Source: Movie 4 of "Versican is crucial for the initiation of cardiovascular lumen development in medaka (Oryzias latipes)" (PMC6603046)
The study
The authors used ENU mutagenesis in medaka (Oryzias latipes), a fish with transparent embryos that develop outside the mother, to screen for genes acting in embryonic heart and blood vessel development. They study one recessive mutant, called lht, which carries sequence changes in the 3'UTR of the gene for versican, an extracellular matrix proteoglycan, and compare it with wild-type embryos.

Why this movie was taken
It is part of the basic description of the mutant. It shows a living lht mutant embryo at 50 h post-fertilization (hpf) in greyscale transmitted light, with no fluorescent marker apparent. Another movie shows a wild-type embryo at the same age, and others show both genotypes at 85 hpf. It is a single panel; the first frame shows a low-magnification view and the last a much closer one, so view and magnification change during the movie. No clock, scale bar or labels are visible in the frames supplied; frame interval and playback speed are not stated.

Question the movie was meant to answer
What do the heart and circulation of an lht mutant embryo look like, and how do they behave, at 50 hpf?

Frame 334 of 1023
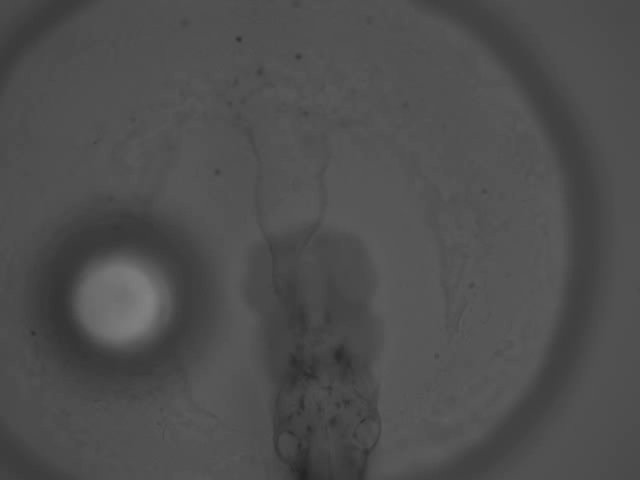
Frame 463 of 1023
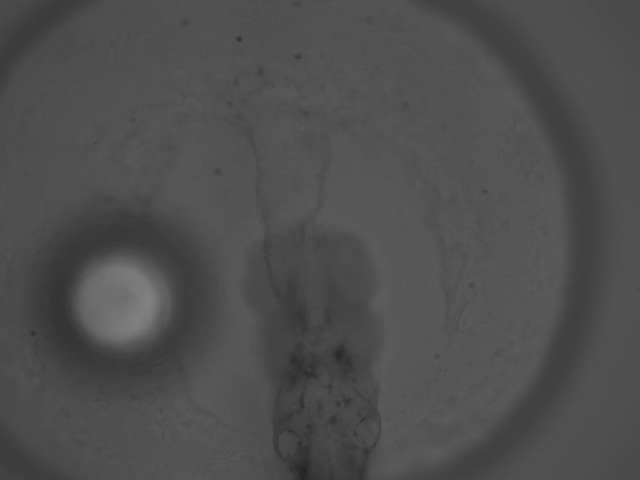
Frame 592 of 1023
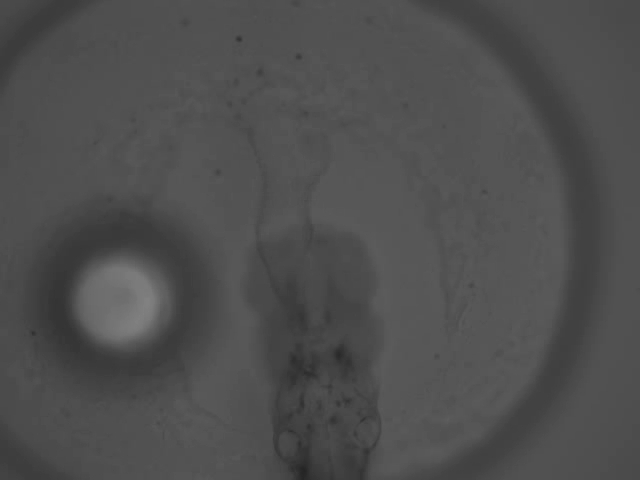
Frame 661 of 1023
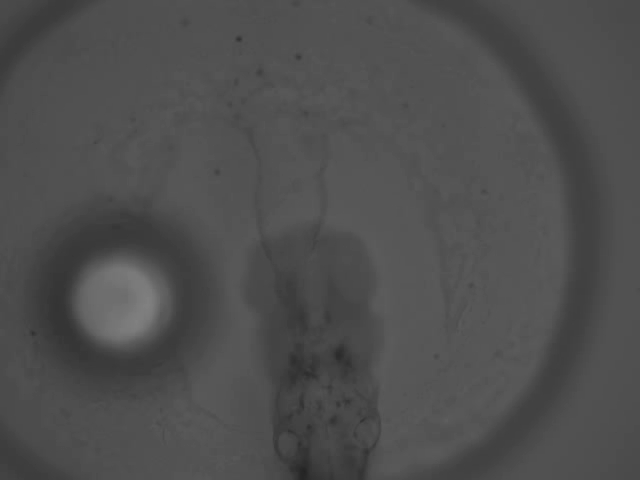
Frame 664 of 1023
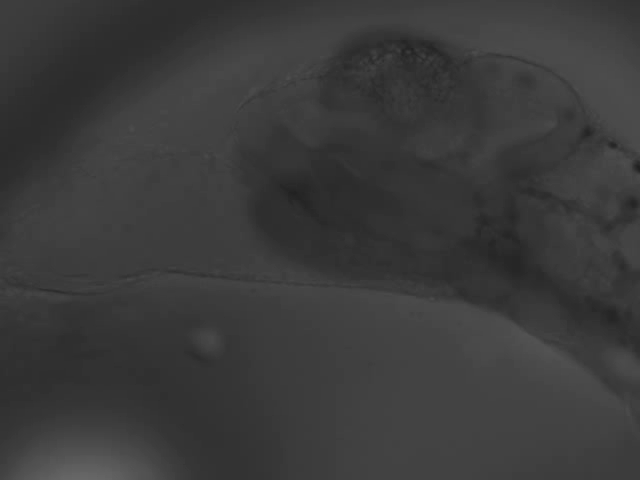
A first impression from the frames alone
The squeeze travels along the heart but leaves a wide gap between the walls. Seen: the outer walls narrow by about a third from above and about a quarter in profile, and they never meet in the planes shown, although every beat travels toward the head. Known: in valveless tube hearts cardiac jelly helps modest myocardial shortening to close the endocardial lumen. Inference: if lht alters versican and therefore the jelly, the wave could pass while fluid leaks back, giving a rhythmic but inefficient pump. The endocardium is not resolved, so the true lumen could close unseen.

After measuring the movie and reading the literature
Mutant heart squeezes but may never close
In one fish embryo short of the matrix protein versican, all 17 measured heartbeats travelled along the heart tube without its outer walls meeting, and in a second such embryo the inner lining did not pinch to the thin thread seen in a normal heart, although blur could hide brief closure.

The tests that would settle cause are missing: no jelly restoration, no flow tracer at 50 hpf, no WT with blocked outflow, and no readable WT outer wall. Everything below is one embryo per movie.

The first reader's observation holds. At 50 hpf the lht heart is a straight tube with two sharp outer walls. In 17 of 17 beats from above, the narrowing moves from yolk inflow to head (y 180 leads y 225 by 2-4 file frames) and the walls never meet: mid-tube width falls 34-38%, never below 34 px. In profile the figure is about 27-28%, less certain because the upper edge is faint. Cuts and compression key frames do not explain it.

That gap alone is not diagnostic. In a normal tube the muscle need not meet, because jelly fills the space and the endocardium closes inside it. The useful test is the fli1:GFP endocardium at 60 hpf. In wild type it pinches to a thread, 0.29-0.31 of relaxed width in all 28-29 contractions at rows 160-175, less completely nearer the inflow. In lht, the band at peak squeeze is 0.69-0.93 of relaxed width in 15 of 15 beats at five levels. Nine narrower readings proved to be frames before or after the squeeze in which one dim edge was missed. Blurring the wild type moderately does not reproduce lht, but strong blur plus time averaging does. So the proximal mutant lumen probably stays open; brief closure is not excluded.

Why is inference. The paper shows negligible jelly in lht and thick jelly in wild type (Fig. 3). Barry's geometry, reviewed in PMC6463132, says a tube without jelly cannot close at ordinary shortening. The main rival is a dead-ended pump: outflow is constricted and beads pool in the mutant heart at 4 dpf (Fig. S6), so the tube may be unable to empty. Distally the section shows almost no lumen, so any gap is proximal only.

Leak-back and an inefficient pump are untested. Blood-cell motion at 85 hpf is aliased here, and blocked outflow already suffices for absent circulation. A 38% narrowing of a thin circular tube would expel over half the lumen area (inference), so the squeeze is not obviously weak. Heart rate is normal (Fig. S1).

The authors report peristalsis, missing jelly and absent flow; I found no measure of closure. What remains new is a medaka versican example of a principle dating from 1948. Decisive tests: fast optical sections of muscle and endocardium in several siblings before the outflow constricts, and wild type with outflow blocked but jelly intact.

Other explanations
1. Blocked outlet: a dead-ended, distended tube cannot empty, so the squeeze stops on trapped fluid. For: clustered outflow cells (Fig. 3), beads bright in the lht heart/inflow but through vessels in WT (Fig. S6), no circulation. Against: beads are at 4 dpf, not 50 hpf; untested here. About 30% as main cause of non-closure; about 85% as sufficient for absent flow.
2. Lumen closes unseen (blur, brief closure, thick endocardium, out of plane). For: severe blur plus time averaging makes WT look like lht; at rows 165-175 lht edges merge into one band; distal lumen nearly absent (Fig. 3J). Against: moderate blur does not mimic it, and at rows 185-195 two edges remain in 67-80% of automatically picked contractions (a pick that also included some relaxed frames). About 35% proximally; likely distally.
3. Outer gap is normal: WT muscle need not meet either, since jelly fills the gap. True in principle; WT outer narrowing could not be measured, so the first reader's second refuting test was not run.
4. Weaker muscle: myofibrils look similar, heart rate not different (Fig. S1: 105 v 109 at 2 dpf, P=0.145); force untested. About 15%.
5. Compression or frame-rate artefact for the outer walls: under 5%, 17 of 17 beats at 11 levels. Not mutually exclusive.

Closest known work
PMC6463132 (opened at passages) is nearest: reviews Barry 1948, where jelly lets modest shortening fully close the lumen and limits backflow; cites jelly-deficient mouse embryos with heart insufficiency, and hyaluronidase-treated rat hearts whose faster refilling is explained as backflow. Same principle and predicted result. Left as new: only a live medaka versican-mutant example, with a one-embryo-each endocardial contrast.
PMC6603046 (source, opened): same embryos and jelly loss; no closure measurement found.
Abstract only, not opened: PMC13312918 (human ADAMTS5 in mouse endothelium diminishes jelly); PMC7403774 (live mouse tube pumping).

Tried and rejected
WT outer-wall narrowing from Movie 1: blood-filled, looping heart between the eyes, no comparable edges. Backflow from Movie 5 blood cells: every 3rd frame kept, motion aliased. Movie 7: heart not resolved. First width measure (25% of peak) gave WT ratios of 0.80-0.89 at several rows, against the contrast; rejected because neighbouring head fluorescence entered the window, replaced by half height over sloping background. Against my reading: with that replacement 9 lht events fell to 0.44-0.58; 9 of 9 precede or follow the squeeze and the printed profiles are broad with one dim edge dropping below half height, not closed tubes. WT rows 180-185 unusable (one bright wall); two-edge counts in contracted WT (0-57%) unreliable and also not in favour. Strong blur plus time averaging reproduces lht ratios from WT.

